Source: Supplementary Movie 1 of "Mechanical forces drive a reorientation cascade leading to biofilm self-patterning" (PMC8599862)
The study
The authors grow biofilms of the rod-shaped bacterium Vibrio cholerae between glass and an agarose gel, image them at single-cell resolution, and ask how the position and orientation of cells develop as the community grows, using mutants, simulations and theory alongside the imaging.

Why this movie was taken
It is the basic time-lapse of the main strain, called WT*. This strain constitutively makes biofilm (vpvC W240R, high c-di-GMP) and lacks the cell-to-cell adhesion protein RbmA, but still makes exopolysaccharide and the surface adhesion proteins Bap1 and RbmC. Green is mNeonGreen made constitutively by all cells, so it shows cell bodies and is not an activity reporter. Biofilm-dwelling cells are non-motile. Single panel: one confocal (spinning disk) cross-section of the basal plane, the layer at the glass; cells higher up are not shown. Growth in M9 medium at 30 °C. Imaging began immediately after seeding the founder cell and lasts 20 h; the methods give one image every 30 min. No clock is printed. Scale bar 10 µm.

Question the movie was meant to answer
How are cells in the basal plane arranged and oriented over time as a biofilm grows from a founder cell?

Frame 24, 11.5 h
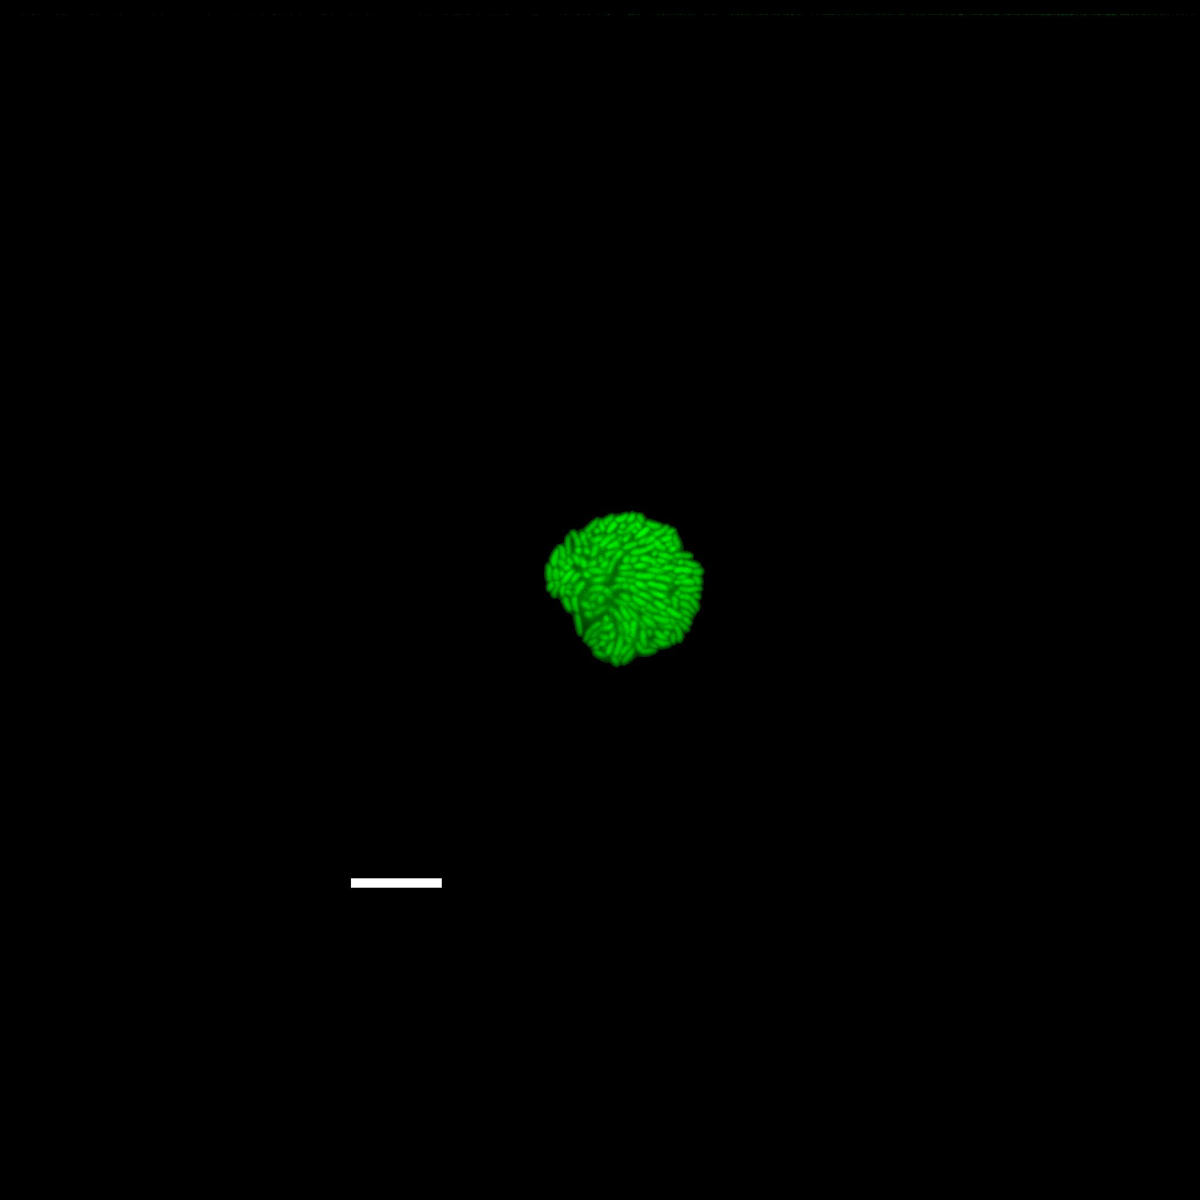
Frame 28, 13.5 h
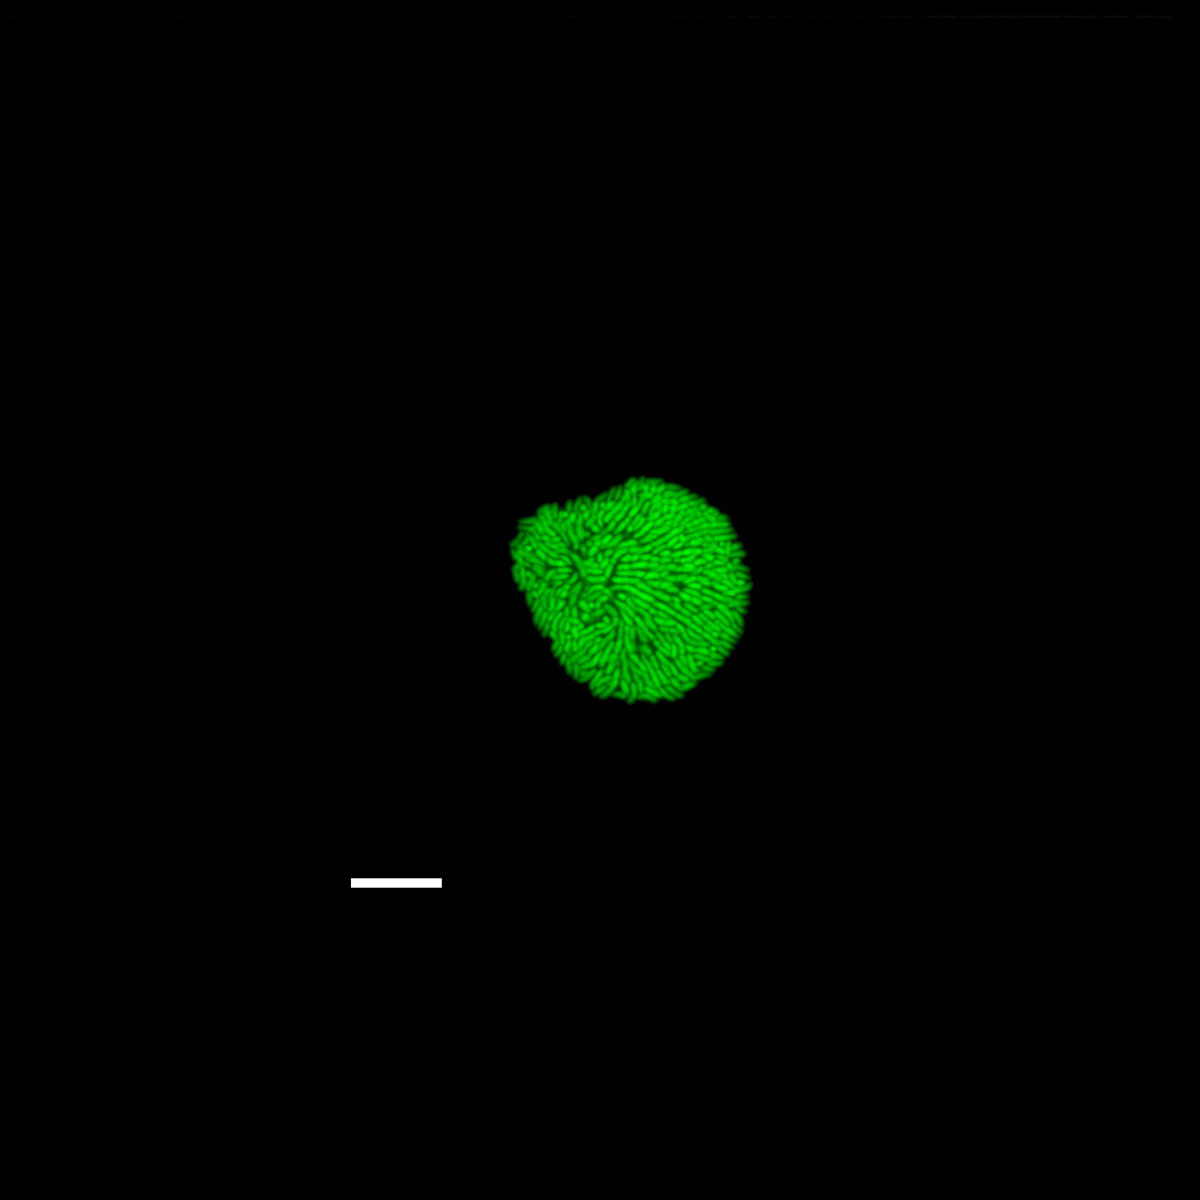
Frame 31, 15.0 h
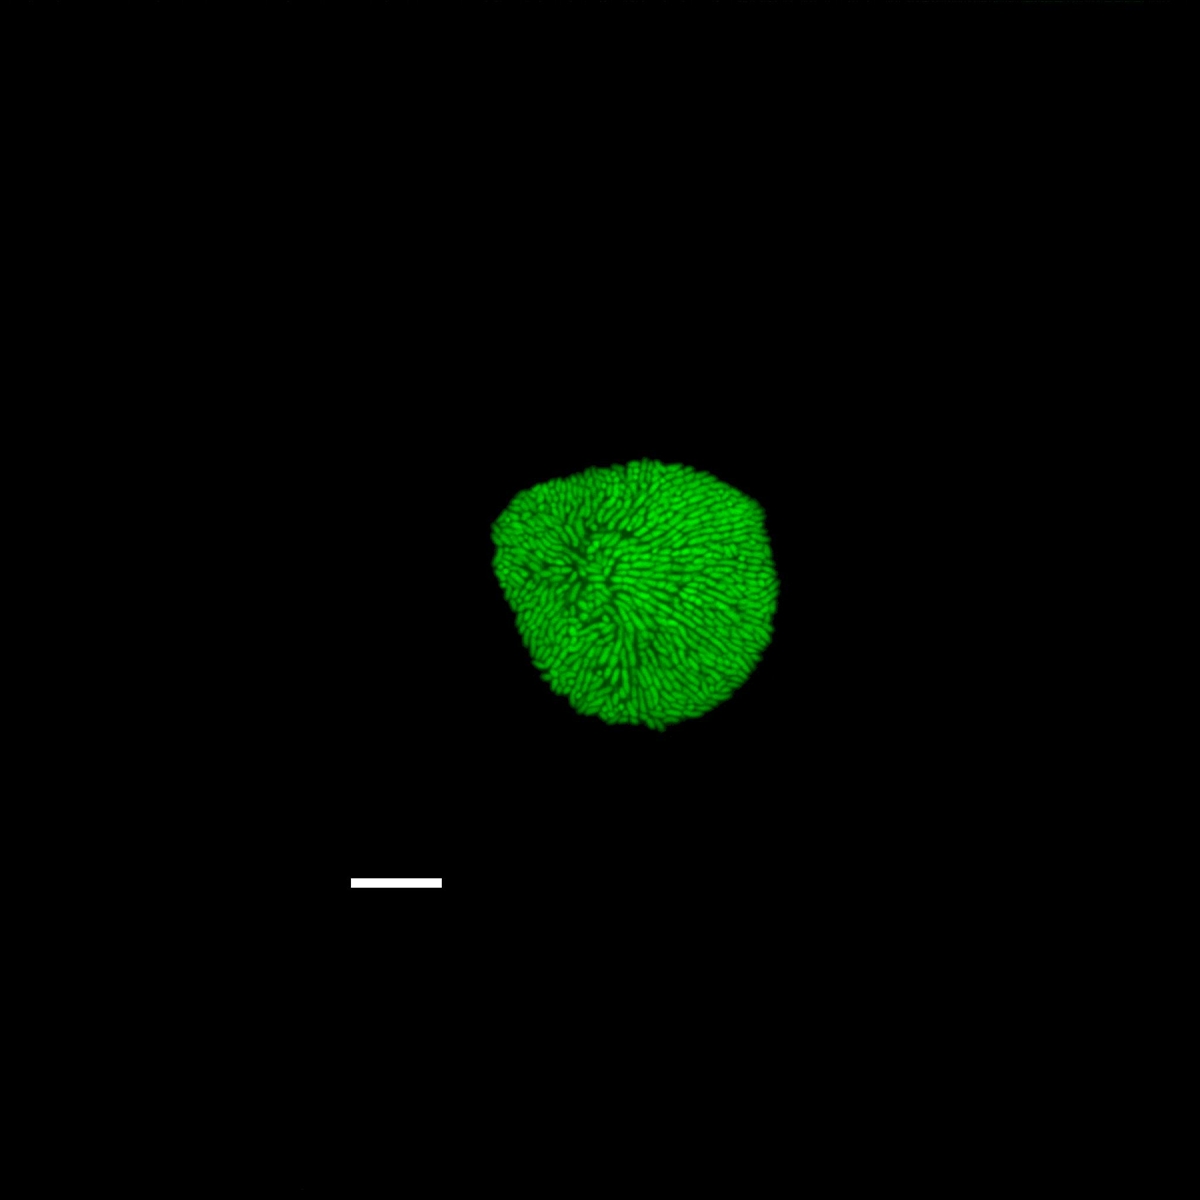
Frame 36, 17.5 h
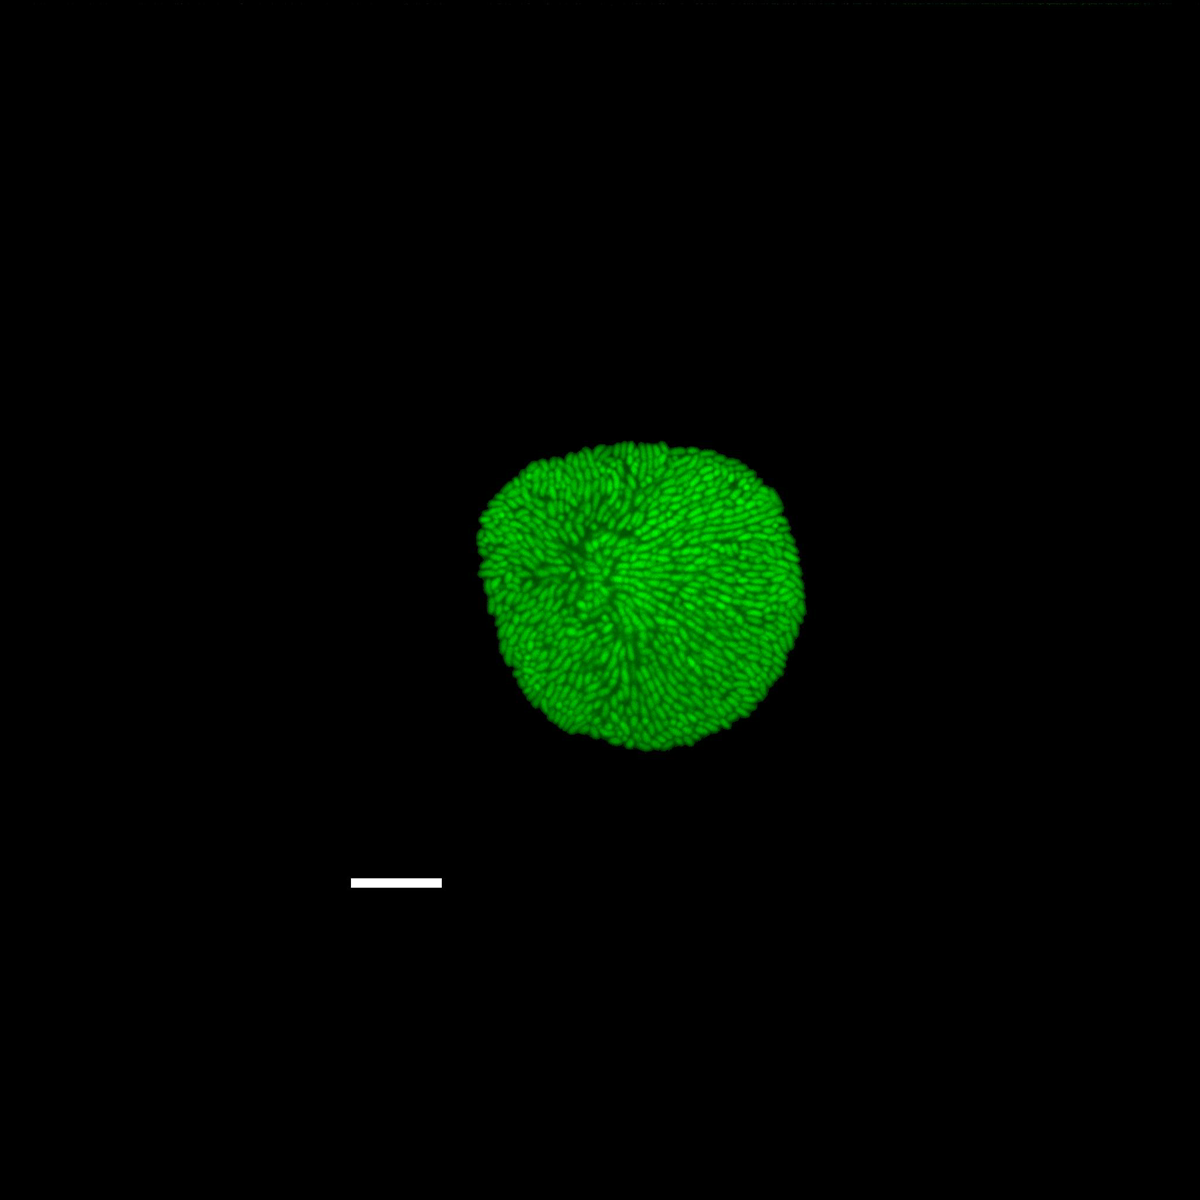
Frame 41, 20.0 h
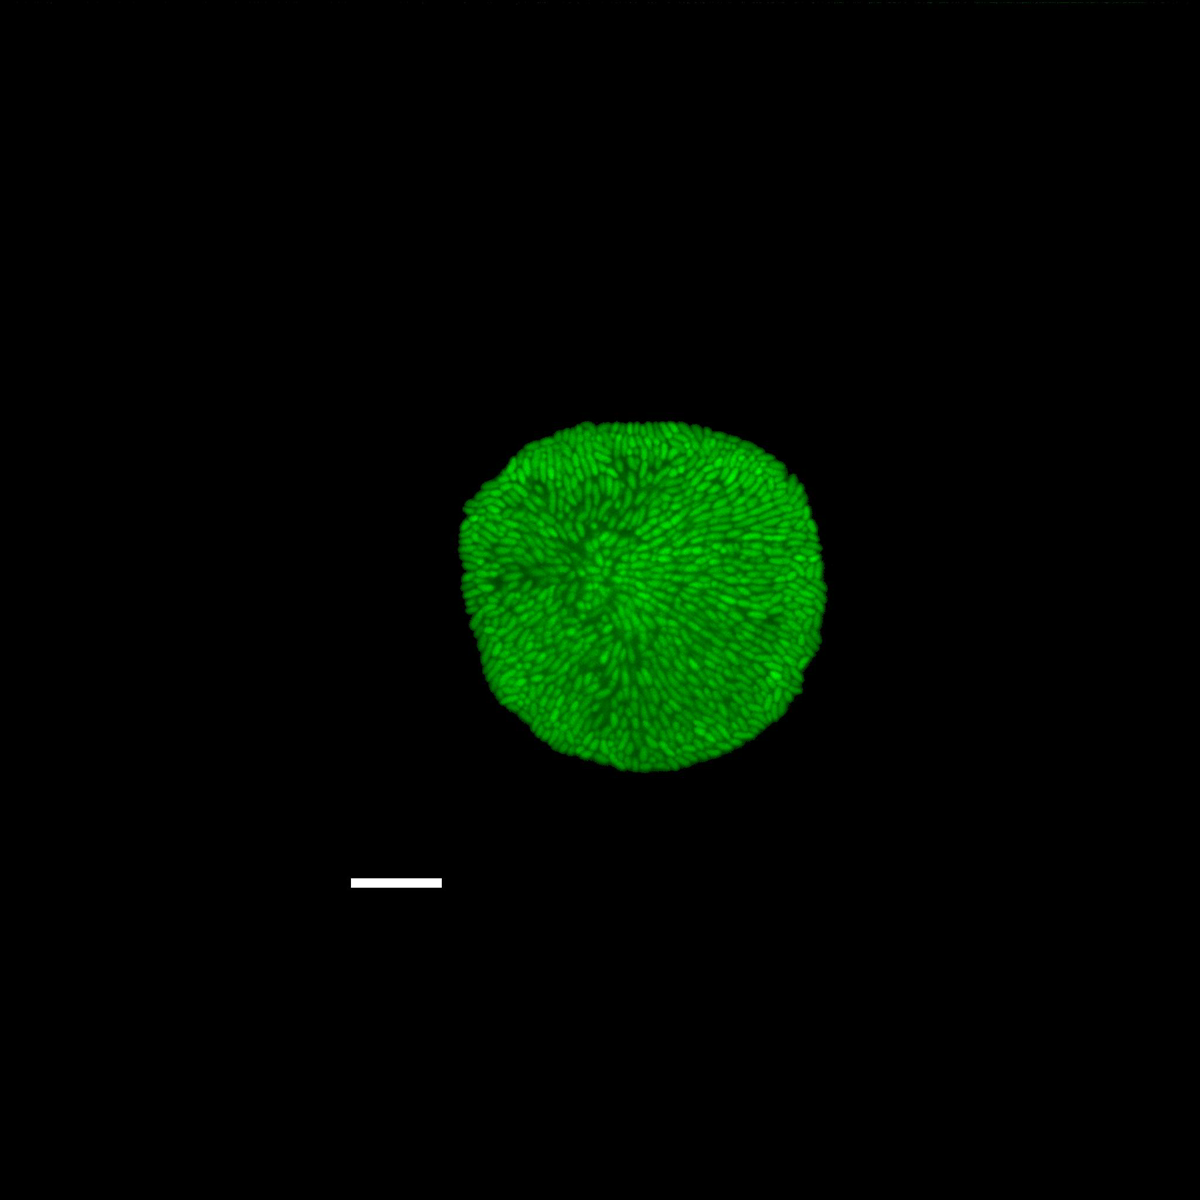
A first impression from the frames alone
The interior freezes nearly cell by cell, so the aster is a fossil record written at the moving edge. Seen: the core, the seams, the dim spot and misaligned patches keep their positions for hours while the rim advances. In 17.5–20 h interior drift is at most about 0.1 µm/h, and some rods show no visible division. The still zone includes flat-looking radial rods, not just the core of short profiles. Inference: if inner basal cells kept growing in the plane, rods outside the core should keep sliding outward, so here orientation seems set once near the rim and then locked. Candidate causes are growth arrest at the glass, Bap1/RbmC adhesion exceeding growth pressure, or growth diverted upward.

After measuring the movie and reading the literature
Biofilm interior stands still while rim grows
In this cholera-bacterium biofilm, cells on the glass more than about 6 µm behind the edge almost stop moving and mostly stop turning while the edge keeps advancing, and the source paper already says so, calling the locked core a fossil record.

A biofilm spreading over glass could expand everywhere, like rising dough, or only near its margin. The first reader saw the second and proposed that cell orientations behind the margin are a frozen record. This is real, and it is already in the source paper. What Movie 1 cannot test is the cause: it has one plane, one strain, and no growth reporter.

I followed small image patches and removed shared motion. Between 17.5 and 20 h, 214 of 244 patches deeper than 6 µm drifted at no more than 0.1 µm/h, but only 24 of 92 patches at 4-6 µm did, while the rim moved at about 0.9-1.1 µm/h. Speed falls smoothly, from 0.92 µm/h about 1 µm behind the rim to 0.02 beyond 12 µm. So the first reader's depth limit should be about 6 µm, and there is no sharp stop. Over 6 h, 86 of 110 patches deeper than 6 µm turned less than 10°; 8 turned more than 20°. Near the rim, 26 of 47 tracked patches turned more than 20°. Radial order in a fixed interior zone rose while it was close to the edge, then stayed at 0.59-0.65. Orientation is thus settled over roughly the outer 3-5 µm, not at the edge itself. The method recovers a synthetic 1% dilation, reading about 12% high.

The one other experimental movie agrees: tracked puncta 9-12 µm deep moved at 0.006-0.04 µm/h while the radius grew by 2.1-3.9 µm/h. Many puncta were lost in linking.

The best explanation is that anchored interior cells tilt and send growth upward, leaving no in-plane flow gradient to turn them. This rests on the authors' data: velocity and growth curves, two-peaked growth, a stationary, expanding centre in WT* kymographs that the mutant lacks, and preliminary upward motion above a still glass plane. One measurement speaks against tilting as the whole story: median tilt at 10-15 µm radius is only about 18°. Nutrient arrest or pinning could contribute there; neither is separable here.

The paper reports a zero-velocity core, plots radially ordered cells with little velocity, and says core cells are 'locked as a fossil record that memorizes the mechanical history they have experienced'. The review file adds that early imperfections are frozen in place. Similar kinematics are described for E. coli colonies. Nothing new is left beyond measuring depth from the rim.

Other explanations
1. Growth arrest from nutrient limitation at the glass, about 12% as main cause. For: still interior; authors say centres become nutrient limited beyond a certain size; fairly flat cells at r 10-15 µm. Against: interior already slow (0.11 µm/h at 5-7 µm deep) when the radius was 9-14 µm; motion above the still plane; no stationary region in the non-adherent mutant of similar size. Not tested in Movie 1.
2. Adhesive pinning alone, with growth held against pressure, about 6%. For: still core needs Bap1/RbmC. Against: continued growth needs an outlet, which is upward, making pinning part of the best explanation. Not separable here.
3. Artefact (registration, repeated frames, display), <2%. Against: common motion removed, and a rim-to-core gradient remains; frames differ; the same method sees the rim move; independent puncta movie agrees.

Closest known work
PMC8599862 (source, opened): same phenomenon, strain, explanation and 'fossil record' wording. What is left: the same thing expressed as depth behind the rim in Movie 1, which is a restatement and not a new result.
PMC12106844 (opened, passages only): E. coli colonies on agar; verticalized interior and a constant-width horizontal peripheral zone that sets radial expansion. Same kinematics; different species, no adhesion-locked orientation record in the passages read.
PMC6411370 (listing only, not opened): model of E. coli colonies, radial expansion limited mechanically.
PMC8963879 (listing only, not opened): radial order set by velocity profile during inward growth.

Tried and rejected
Per-frame velocimetry: jitter floor about 0.05-0.1 µm/h, so chained tracking with common motion removed was used for the interior.
Cell-length segmentation for in-place division: few cells segmented and late blur; used neither for growth nor arrest.
Puncta density in fixed rings of Movie 3: the 4-8 µm ring rises 0.225 to about 0.33 per µm² then is flat, the inner 4 µm has no trend; weak, since depth and detection change. The early rise speaks against a complete absence of new cells there at that stage.
Puncta linking lost many rim puncta and some deep ones (e.g. 36 of 65 kept at >12 µm, frames 77-95), so rim speeds are lower bounds and cells that vanished are not counted as still.
S in the outermost bin is biased by the colony outline and not interpreted.
My earlier statement that still cells are substantially tilted over most of the radius was narrowed after viewing Supplementary Fig. 8c.

